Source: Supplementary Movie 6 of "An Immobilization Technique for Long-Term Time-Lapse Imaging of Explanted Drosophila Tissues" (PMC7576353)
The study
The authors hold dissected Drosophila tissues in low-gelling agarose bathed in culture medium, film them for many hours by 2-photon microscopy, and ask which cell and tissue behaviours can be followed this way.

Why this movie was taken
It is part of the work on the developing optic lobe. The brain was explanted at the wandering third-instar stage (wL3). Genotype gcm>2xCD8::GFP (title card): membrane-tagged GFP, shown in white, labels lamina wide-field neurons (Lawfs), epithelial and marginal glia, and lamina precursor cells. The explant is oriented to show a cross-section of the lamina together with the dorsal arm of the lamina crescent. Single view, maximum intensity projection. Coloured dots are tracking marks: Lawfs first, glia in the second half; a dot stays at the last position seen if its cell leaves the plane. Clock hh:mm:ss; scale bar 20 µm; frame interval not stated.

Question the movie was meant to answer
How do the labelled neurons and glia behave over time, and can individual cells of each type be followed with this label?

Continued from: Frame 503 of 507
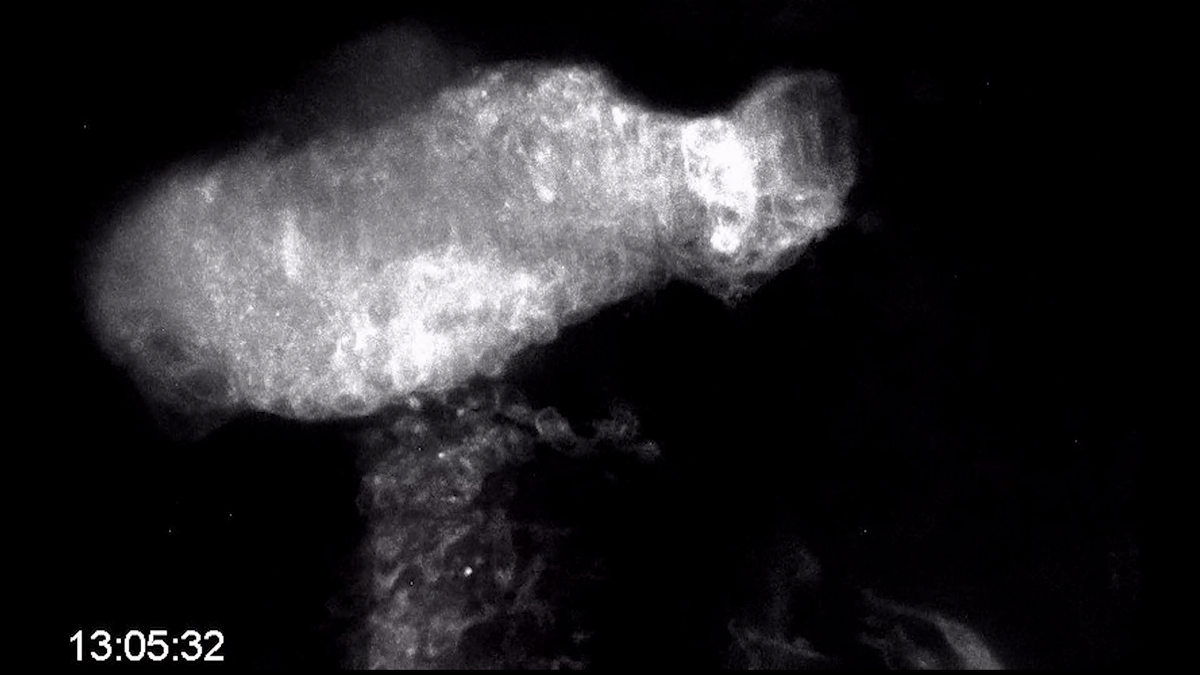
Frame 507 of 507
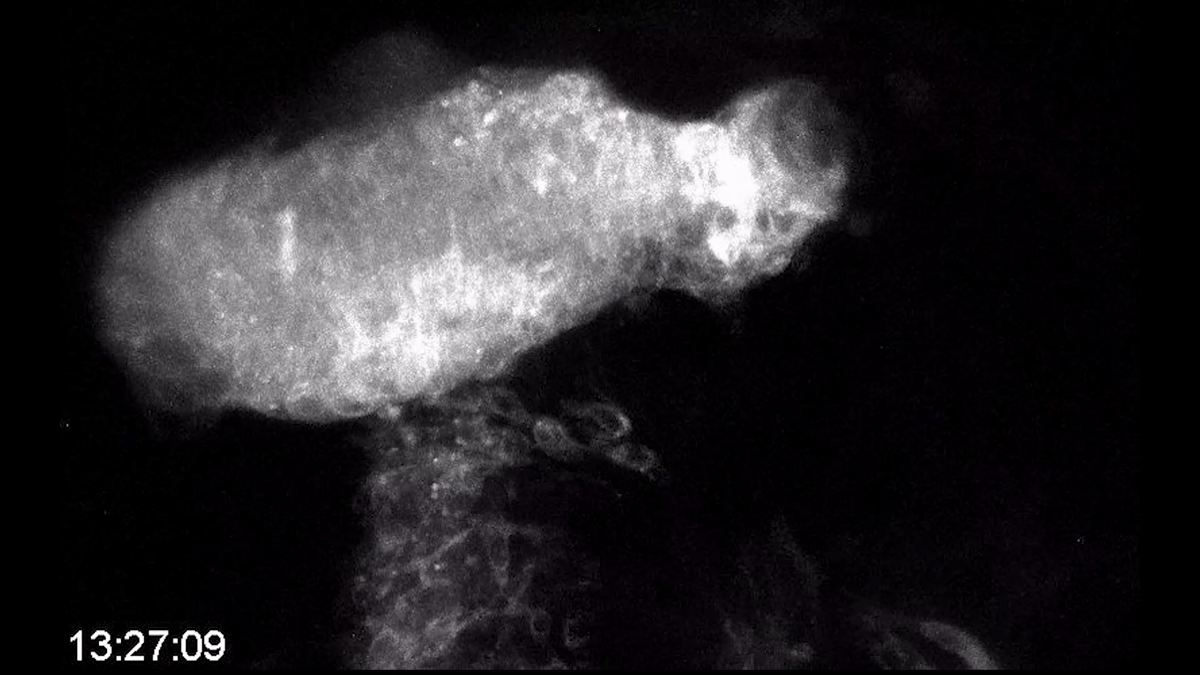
The Lawf route remains nearly empty over these last 22 minutes: no cell leaves the dorsal domain, and the stragglers near the medulla border hardly advance. Their frayed end resolves by 13:27 into elongated cells with membrane GFP around unlabelled interiors. They therefore look intact, and are probably paused or settling rather than fragmenting, although a small focal shift could also sharpen them. Branched, angular outlines also become clearer in the medulla cortex, and some may be Lawf processes, but their cells of origin cannot be traced.

In the domain, the rounded cell body at the base of the bright cluster becomes tapered toward the exit without moving appreciably. It may be preparing to leave, but the blunt cone beyond it does not reopen into a stream. Bright specks persist in the outer lamina, so local cell death remains possible, without obvious tissue collapse.

Individual Lawfs were thus followed through most of their journey, whereas glia were followed only partway along the lamina, with their final layer and subtype unresolved.

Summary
The developing lamina receives migrants from a glial precursor domain at the dorsal end of its crescent. In earlier work, this region produced both Lawfs, which travel to the medulla cortex, and epithelial and marginal glia, which settle around the R1–R6 growth cones (PMC6107658 for the glial layers). At 00:00 a chain of presumed Lawfs already bent beneath the lamina, so migration had probably begun before dissection. The first tracked Lawf left the dorsal cluster and reached the medulla border in about three hours; a later one repeated the route and neared the leaders by about 06:45. Between about 04:20 and 06:20 a few labelled cells left the bend by other ways, toward deep cells or outward. The chain emptied, refilled, then separated from its exit by 09:36. The glial sequence returns to 03:00 in the same recording. Between about 04:05 and 07:34, two tracked glia moved along the lamina's inner margin, while Lawfs used the neighbouring neck. From about six hours the dorsal domain shrank and shifted toward the far lamina, by about three cell diameters at the end. By 13:05 the neck was a blunt cone. At 13:27 the Lawf route was nearly empty, outlined cells occupied the medulla cortex, and the lamina's glial region was broader.

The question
The movie answers partly: clearly for Lawf movement, less so for glia. Individual Lawfs leave the dorsal cluster, advance unevenly and mostly follow a shared route to the medulla border (frames 220–334). Most of the journey can be followed because outlined cells cross an unlabelled gap, but fixed dots cannot distinguish arrival from loss. Two glia move further than surrounding tissue along the lamina's inner margin (frames 363–461), showing that single glia can be followed partway; for the second, tissue drift accounts for about a third of the distance at most. Their departure, final layer and subtype remain unresolved, since the label is shared and lamina cells are densely packed. Position and route support the identities; gcm-driven GFP alone does not.

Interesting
The Lawf stream came in bursts, then nearly stopped as its neck closed and the dorsal domain retracted. Supply may end normally, culture may remove a cue or substrate, or contraction or rotation may carry the exit away. I am confident of the thinning and the displacement, but not the cause, because cells can leave the plane. Compare full volumes with brains fixed at matched stages, and label new cells by photoconversion.

Tapered cells spanning the dorsal domain shifted their bodies slightly inward, which could begin delamination or be nuclear movement within an epithelium. I am moderately confident of the shape change, but no outer attachment was seen to release and no such cell was followed out. Image sparse membrane clones with nuclear, E-cadherin and myosin reporters, then perturb myosin in those cells.

Lawf and glial routes diverged beside the same inner border. The cells may read different cues or substrates, or be sorted before leaving. Divergence is fairly secure, though based on two glia whose departures were missed. Combine clonal lineage tracing with live Repo and axon reporters, then ablate scaffold axons and test whether only glia stall.

